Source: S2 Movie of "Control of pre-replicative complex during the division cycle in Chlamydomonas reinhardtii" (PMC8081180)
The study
The authors use temperature-sensitive mutants and fluorescently tagged replication proteins to ask how DNA replication proteins are controlled in this single-celled green alga, which grows through a long G1 and then divides several times in quick succession inside the mother cell wall.

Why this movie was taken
It is one of a set following MCM4-Venus (a tagged subunit of the MCM helicase) in living cells of different genotypes. This cell carries cdc27-6, a temperature-sensitive mutation in a subunit of the anaphase promoting complex, which is needed for the metaphase-anaphase transition. Cells were held in G1 by nitrogen deprivation, then placed on agarose pads at 33°C. Lower right: MCM4-Venus in green and, as we read it, chloroplast autofluorescence in red. Lower left: apparently a transmitted-light view of the same cell. Upper left: a red trace against hours after plating; its quantity is not labelled in the frames seen. Upper right: empty axes. Frames are 3 min apart; the printed clock runs from 08:00 to 17:57 (h:min). A scale bar is drawn, length not stated.

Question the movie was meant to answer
Where is MCM4-Venus in a cdc27-6 cell over time, and does its distribution change?

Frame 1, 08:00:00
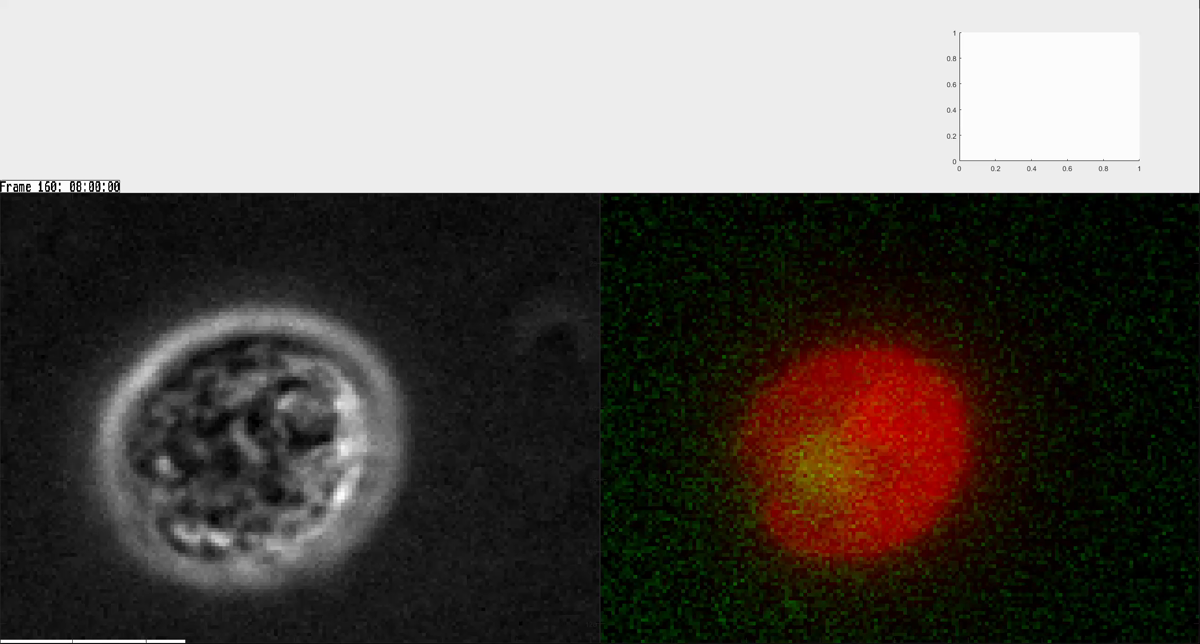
This is a single Chlamydomonas cell carrying two systems to follow together: the MCM helicase, loaded at replication origins and used to unwind DNA, and the anaphase promoting complex (APC), the ubiquitin ligase that triggers sister chromatid separation and mitotic exit by marking securin and cyclins for destruction. In this alga, from other work, replication proteins are scarce through most of the long G1 and accumulate as cells commit to division. MCM is then nuclear, leaving transiently for the cytoplasm at each mitosis. At 33°C, cdc27-6 should disable the APC, so a cell may replicate and enter mitosis but stall before anaphase. The test is whether MCM4 can leave the nucleus, and return, without APC function.

Eight hours in, the cell is still one undivided, smoothly rounded unit, with no cleavage furrow. MCM4-Venus is already detectable and concentrated in one diffuse patch, off-centre, where chloroplast autofluorescence is weaker than in the bright mass opposite. That fits a single nucleus sitting in the hollow of the cup-shaped chloroplast, though no DNA marker confirms it. A compact MCM4 pool suggests late G1 or early division phase, before any mitotic release, but one frame cannot separate these. It also cannot distinguish loaded from free nuclear MCM.

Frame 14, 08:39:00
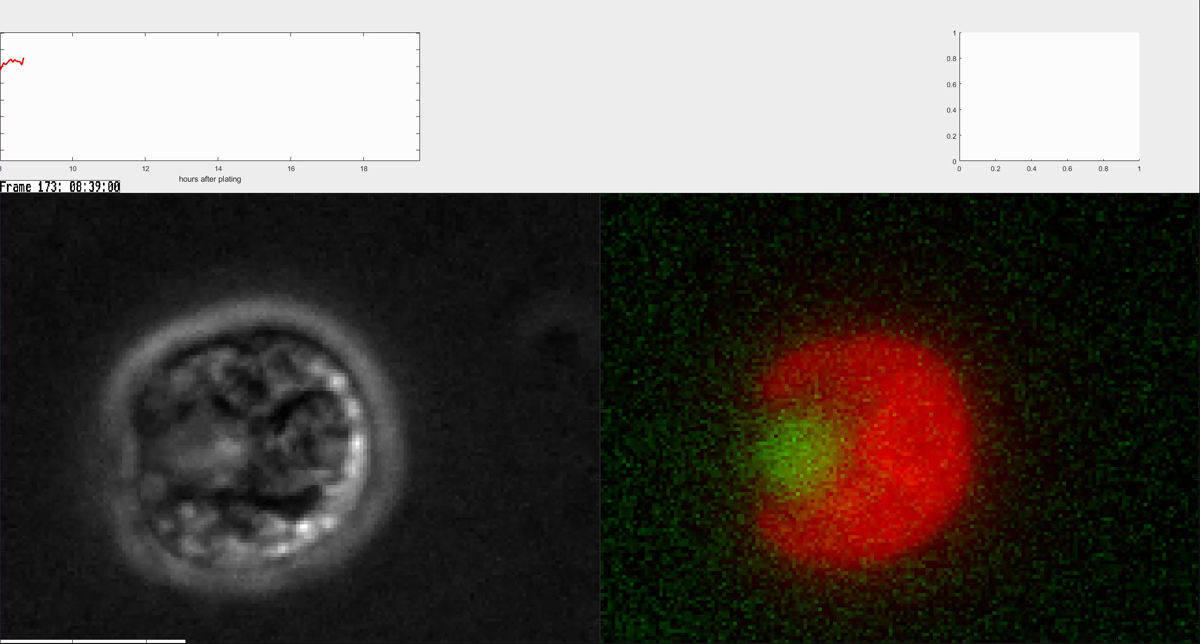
The cell keeps its MCM4 pool together while its interior reorients and, at the end, its outline starts to change. MCM4-Venus remains one compact patch, with no dispersal into the cytoplasm, so the nucleus probably has not reached the mitotic release. The patch shifts toward the cell edge as the chloroplast's open mouth comes into view around it. A round body near the cup's base, probably the pyrenoid, shifts the opposite way, which suggests that the contents turned as a unit. Wild-type protoplasts are known to rotate inside the wall before division.

MCM4 also stands out more strongly, but less overlapping chlorophyll or better focus could explain that as easily as new protein or import.

Between 08:33 and 08:39 the side beside the nucleus flattens and a smoother zone appears inside it. This may be an early division-related shape change, since cleavage in this alga begins near the nucleus, but no furrow has cut in, and a changed viewing angle could contribute.

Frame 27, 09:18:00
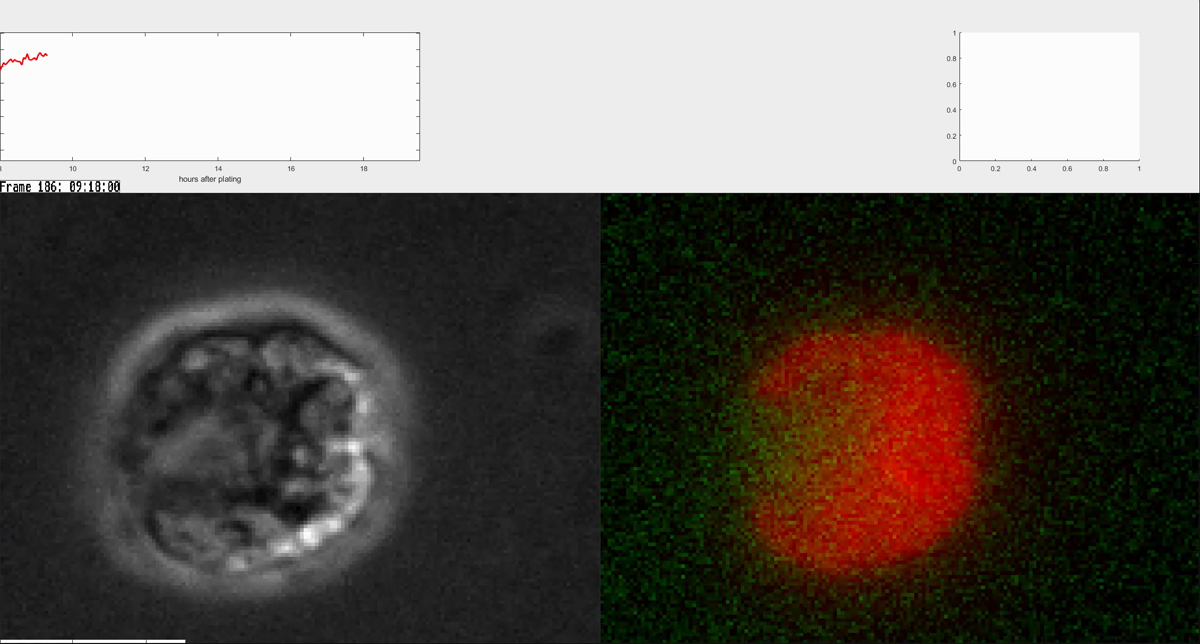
The cell releases MCM4 from its compact, presumably nuclear pool, as expected on entry into mitosis. The patch is still compact, though dimmer, at 08:42; by 08:45 its peak has halved and it has spread to about one and a half times its former width, leaving a haze through the chloroplast hollow. The cup keeps its orientation, so rotation is an unlikely cause. The MCM4 signal summed over the cell does not fall, apart from a single dark frame at 08:48, so dilution into the cytoplasm explains the dimming better than degradation.

MCM4 does not visibly re-concentrate over the next half hour. In the study's wild-type movie the fading around each division lasts only a frame or two, so this persistence fits a mitotic arrest: release seems not to need full APC function, whereas return probably needs the mitotic exit that APC drives.

The flattening beside the nucleus has largely rounded out by 08:45, so it was not the start of a stable furrow. Instead, from about 09:00, a small notch forms at the opposite edge, by the chloroplast base, denting the chlorophyll outline clearly by 09:06-09:12. It could be an early cell indentation or the start of chloroplast division; the cell remains undivided.

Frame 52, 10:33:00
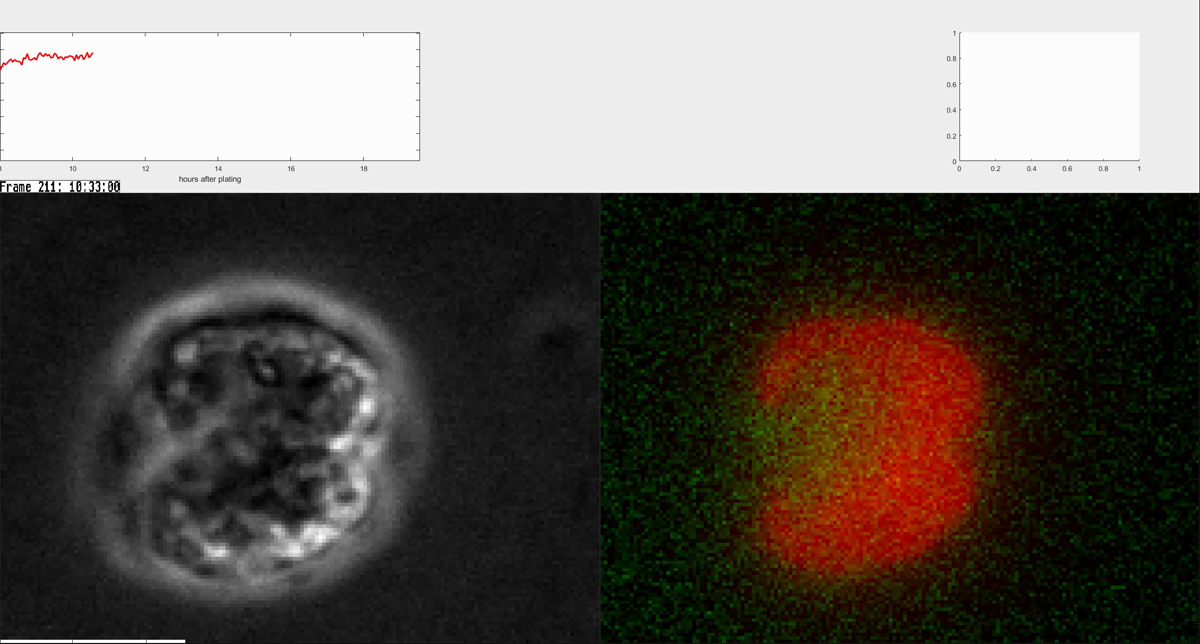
The cell holds MCM4 dispersed for another 75 minutes, which strengthens the case for mitotic arrest. MCM4-Venus stays a haze across the chloroplast hollow and never regains its compact patch. Its signal summed over the cell is about one and a half times that before release, so the missing patch does not mean lost protein; MCM4 may still be accumulating, although less chlorophyll overlap could also raise the signal. The cell keeps growing too: the chloroplast's projected area at 10:00 is about a fifth larger than at 08:00.

The notch at the chloroplast base deepens by 09:30-09:42 and more slowly after that, denting the chloroplast without splitting it. On the opposite, nuclear side, a pale, oblique, granule-poor band within the MCM4 haze narrows from 09:54 into a streak, which by 10:33 reaches the cell edge. A cleavage furrow is unlikely: cdc27-6 cells are known to build a spindle that lasts for hours and to form no cleavage furrow (PMC9448001). The band may be the spindle region, or cytoplasm squeezed between chloroplast lobes, but no microtubule marker is present.

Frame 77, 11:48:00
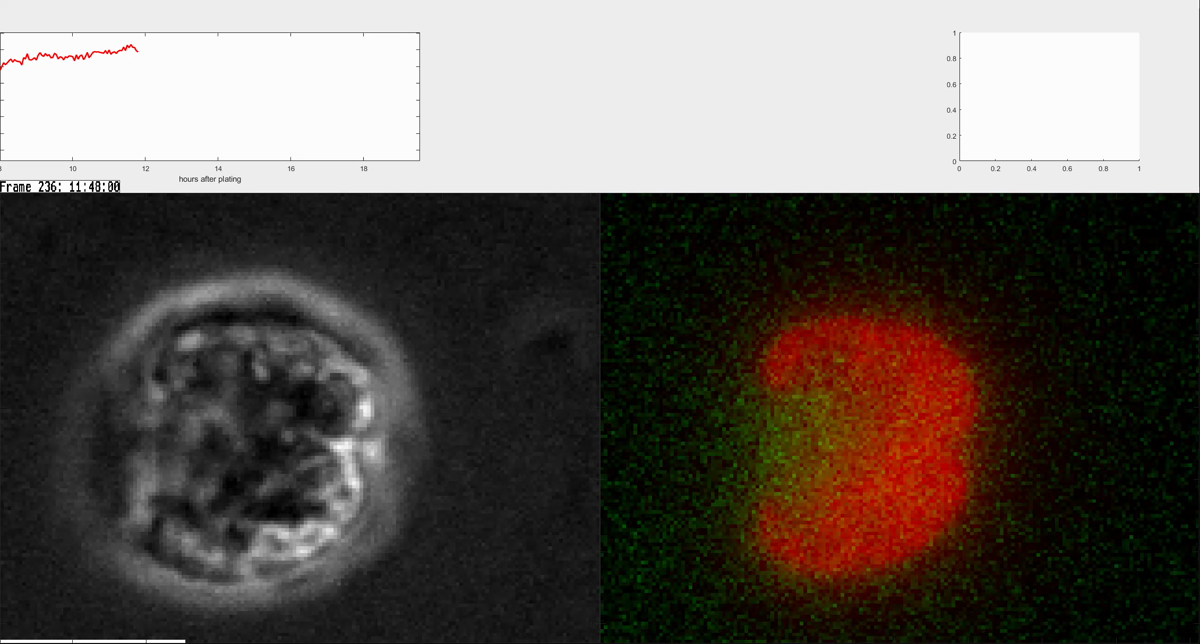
The cell stays in the apparent mitotic arrest and does not divide. The oblique streak on the nuclear side still runs inward at 10:45, but it shortens and broadens by 10:57 and has lost its linear form by 11:12, leaving a flattened cell face set back from the surrounding wall. It never advanced like a furrow, in keeping with the absence of cleavage in cells lacking APC function. If it marked the spindle region, its fading need not mean spindle breakdown: in other cdc27-6 cells spindles last for hours (PMC9448001), so this one could have turned out of view.

At the chloroplast base the notch has become a lasting cleft, with less chlorophyll in the rim there than in the lobe on either side, yet the chloroplast stays joined behind it. Local constriction of the chloroplast can therefore persist without daughters forming. Growth of the chloroplast slows, its projected area being about a quarter larger by 11:00 than at 08:00 and little changed by the end of this interval.

MCM4-Venus remains a broad haze in the chloroplast hollow, three hours after release, and is no weaker in total. No compact patch reforms, which still fits nuclear return needing APC-driven exit.

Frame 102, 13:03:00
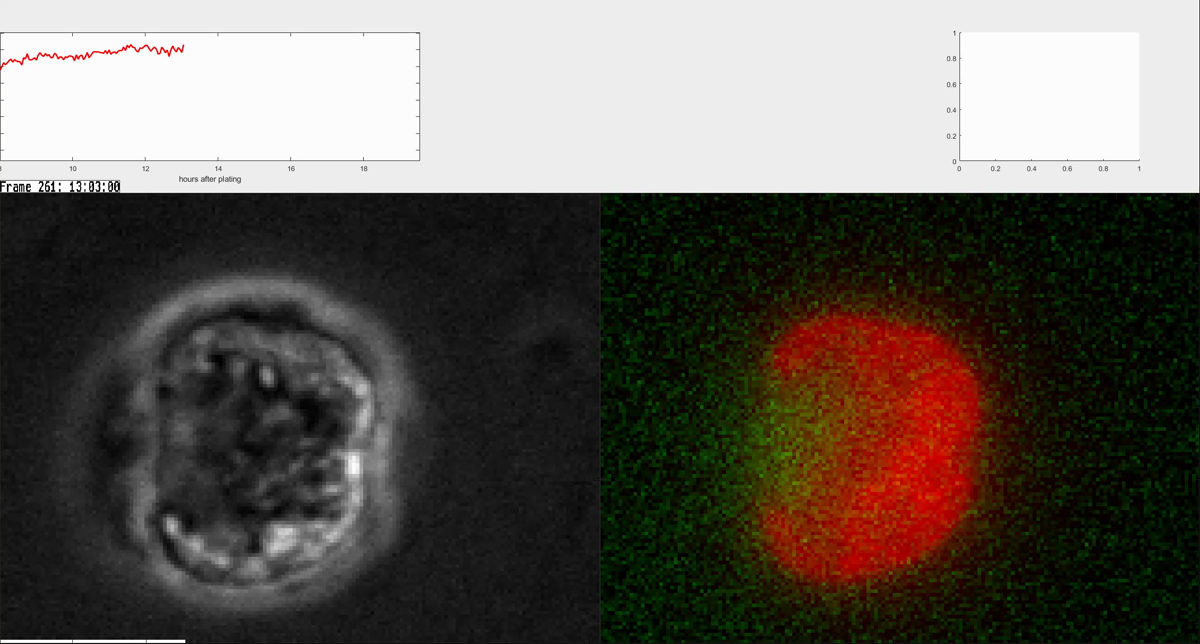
The cell remains arrested and undivided, and the cleft in its chloroplast persists. In transmitted light the edge at the chloroplast base looks smoother from 12:12 to 12:51, but chlorophyll shows the indentation at nearly constant depth, and the rim between the two lobes is still about 15% dimmer than the lobes at 12:51 and 13:03. The constriction has therefore not relaxed; only its outline changes, perhaps through a slight tilt. Behind the cleft the chloroplast stays one continuous cup. A stalled chloroplast division would look like this, as would a fixed indentation of the cell pressing on the chloroplast, and nothing here marks either one. The face on the nuclear side stays flat and set back from the wall, with no furrow.

MCM4-Venus stays spread through the chloroplast hollow, strongest toward its mouth, with no compact patch more than four hours after release. Its total signal holds steady, so loss of the protein does not account for the absent nuclear pool. In the study's cdk1-1 and cycb-5 movies, MCM4 instead stays in a compact nuclear pool through similarly long incubations, so prolonged arrest alone does not disperse it.

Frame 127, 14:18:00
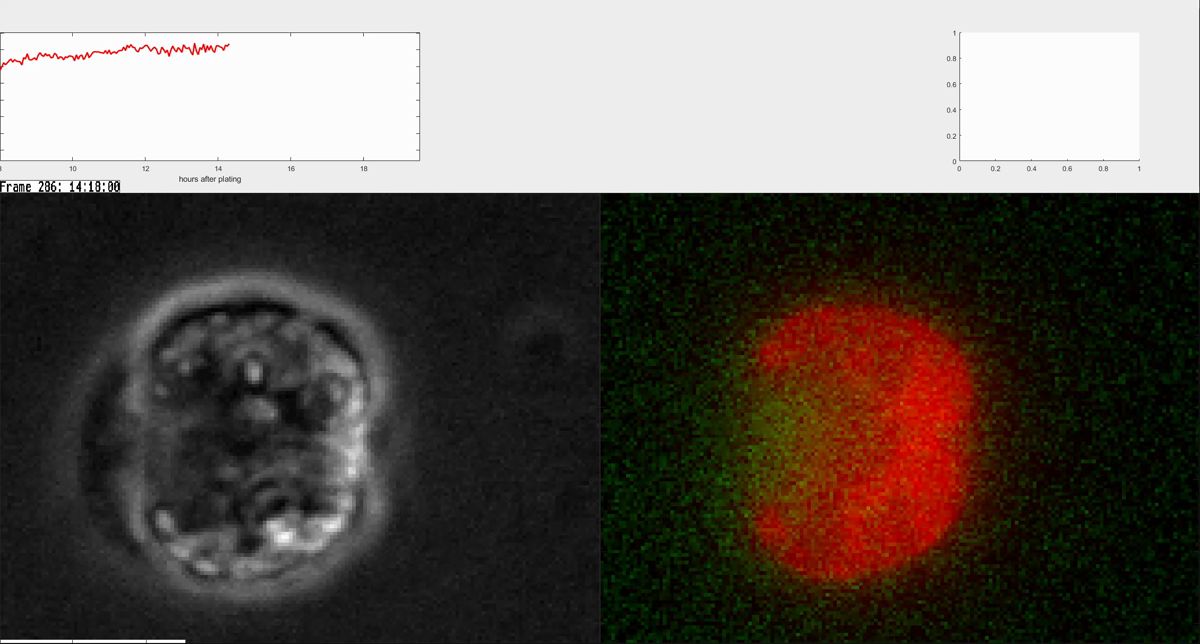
The arrested cell keeps its chloroplast cleft and still does not divide. The cleft is somewhat clearer at 13:15-13:42, when the rim between the lobes is about a fifth dimmer than the lobes, and returns to about 14% dimmer by 14:18, while the indentation itself stays. This is a small fluctuation in a stable constriction, and slight focus changes could produce it. The outer cell outline dents at the same place, so the cell surface is drawn in along with the chloroplast. The flat nuclear-side face and a bright granule deep in the cell hold their positions, which makes a turn of the whole cell unlikely.

MCM4-Venus remains a haze in the chloroplast hollow, with no compact patch about five and a half hours after release, so the cell probably remains in mitosis. Beside the granule a pale rounded body becomes clearer by 14:06, perhaps a vacuole or a chloroplast structure, but MCM4 does not concentrate there and nothing identifies it as a nucleus.

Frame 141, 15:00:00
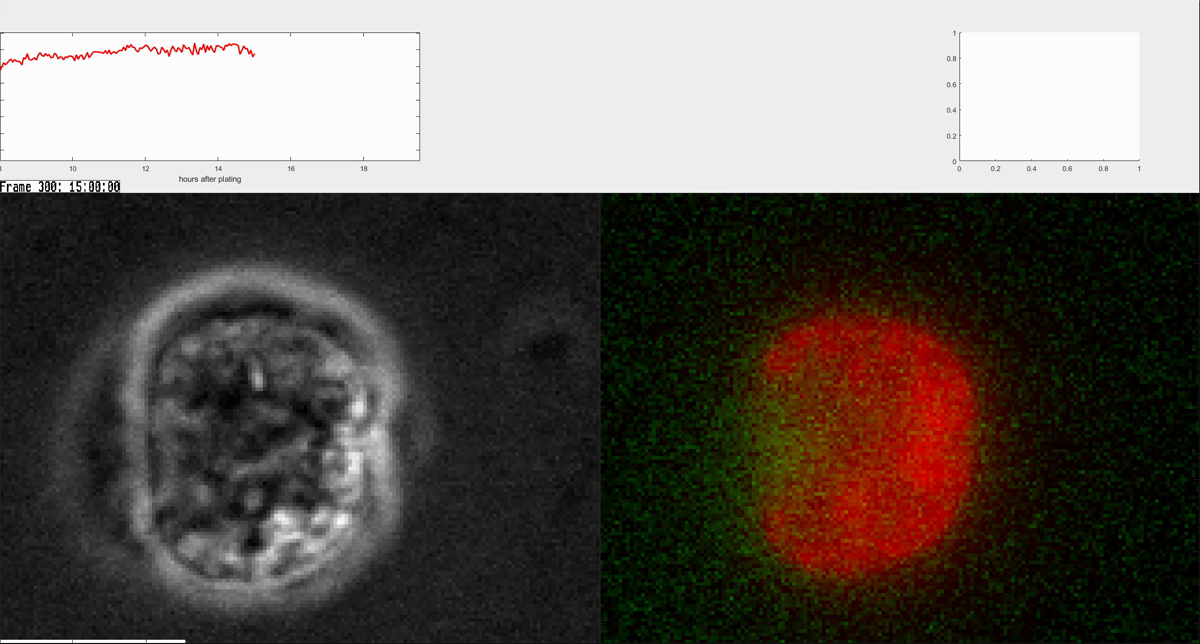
The cell rearranges its interior, still without dividing. From 14:45 a thin oblique line forms deep in the cell, and by 14:54-15:00 it is longer and points toward the cleft at the chloroplast base. A shorter streak extends inward from the flat nuclear-side face between 14:39 and 14:54, then blurs by 15:00. The two do not join, and cells lacking APC function form no cleavage furrow or furrow-associated microtubule line (PMC9448001), so a cleavage plane is unlikely. The inner line could be the margin of a chloroplast lobe behind the cleft, and the streak a strand of cytoplasm; neither is labelled. The cleft itself persists without deepening. The central granule stays in place, which argues against a large turn of the cell, although a focus change at 15:00 probably alters how the edges and the line look.

MCM4-Venus remains a haze toward the chloroplast mouth, with no compact patch more than six hours after release. Its distribution does not follow these structures, so they give no sign of mitotic exit.

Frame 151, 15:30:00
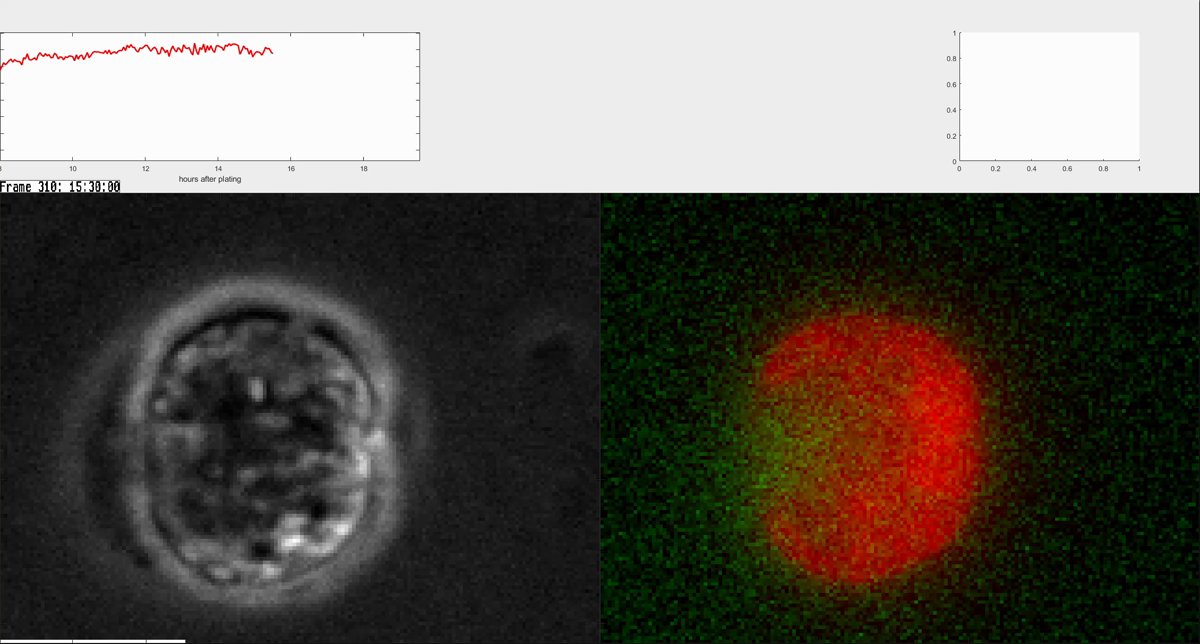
The cell stays arrested with its internal lines largely in place for this half hour. The oblique central line lasts through 15:24, so it was not just the focus change at 15:00, but it becomes broken and is faint by 15:30. The short streak from the flat nuclear-side face returns at 15:06 and is clear again from 15:21, roughly level with the cleft opposite, yet the two never meet. Folded chloroplast margins or cytoplasmic strands moving in and out of the imaged plane could explain this better than cleavage, which APC loss is known to block. The cleft at the chloroplast base holds its depth through 15:30.

The dark gap under the wall also lengthens near one end of the cell, perhaps as the protoplast pulls away slightly.

MCM4-Venus remains a haze at the chloroplast mouth, nearly seven hours after release. With no compact patch, nothing indicates mitotic exit.

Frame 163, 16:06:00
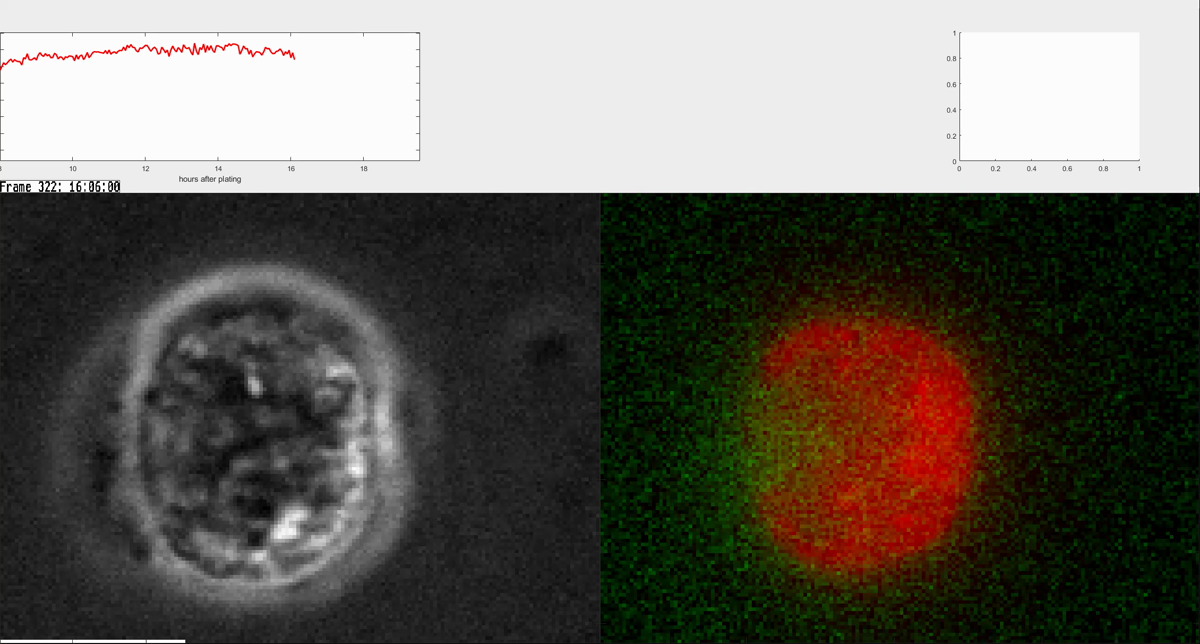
The cell loses sight of its nuclear-side streak and remains undivided, while MCM4 stays out of the nucleus. The streak from the flat face is strongest at 15:42, is blurred by 15:48 and does not re-form. The thin oblique line on the chloroplast-base side is clear again from 15:48 to 16:00, so its fading at 15:30 was temporary; by 16:06 it is no longer distinct. The two sides therefore do not behave as one furrow, which favours separate folds or strands that drift through the imaged plane.

At 16:06 the two chloroplast lobes are less distinct from the rim between them, but the indentation at the cleft remains, so the constriction has not been undone. The change comes in a single step with an apparent focus shift, and the chlorophyll-bearing area falls by only a few per cent, within its frame-to-frame variation.

MCM4-Venus remains a haze at the chloroplast mouth more than seven hours after release, still consistent with mitotic arrest.

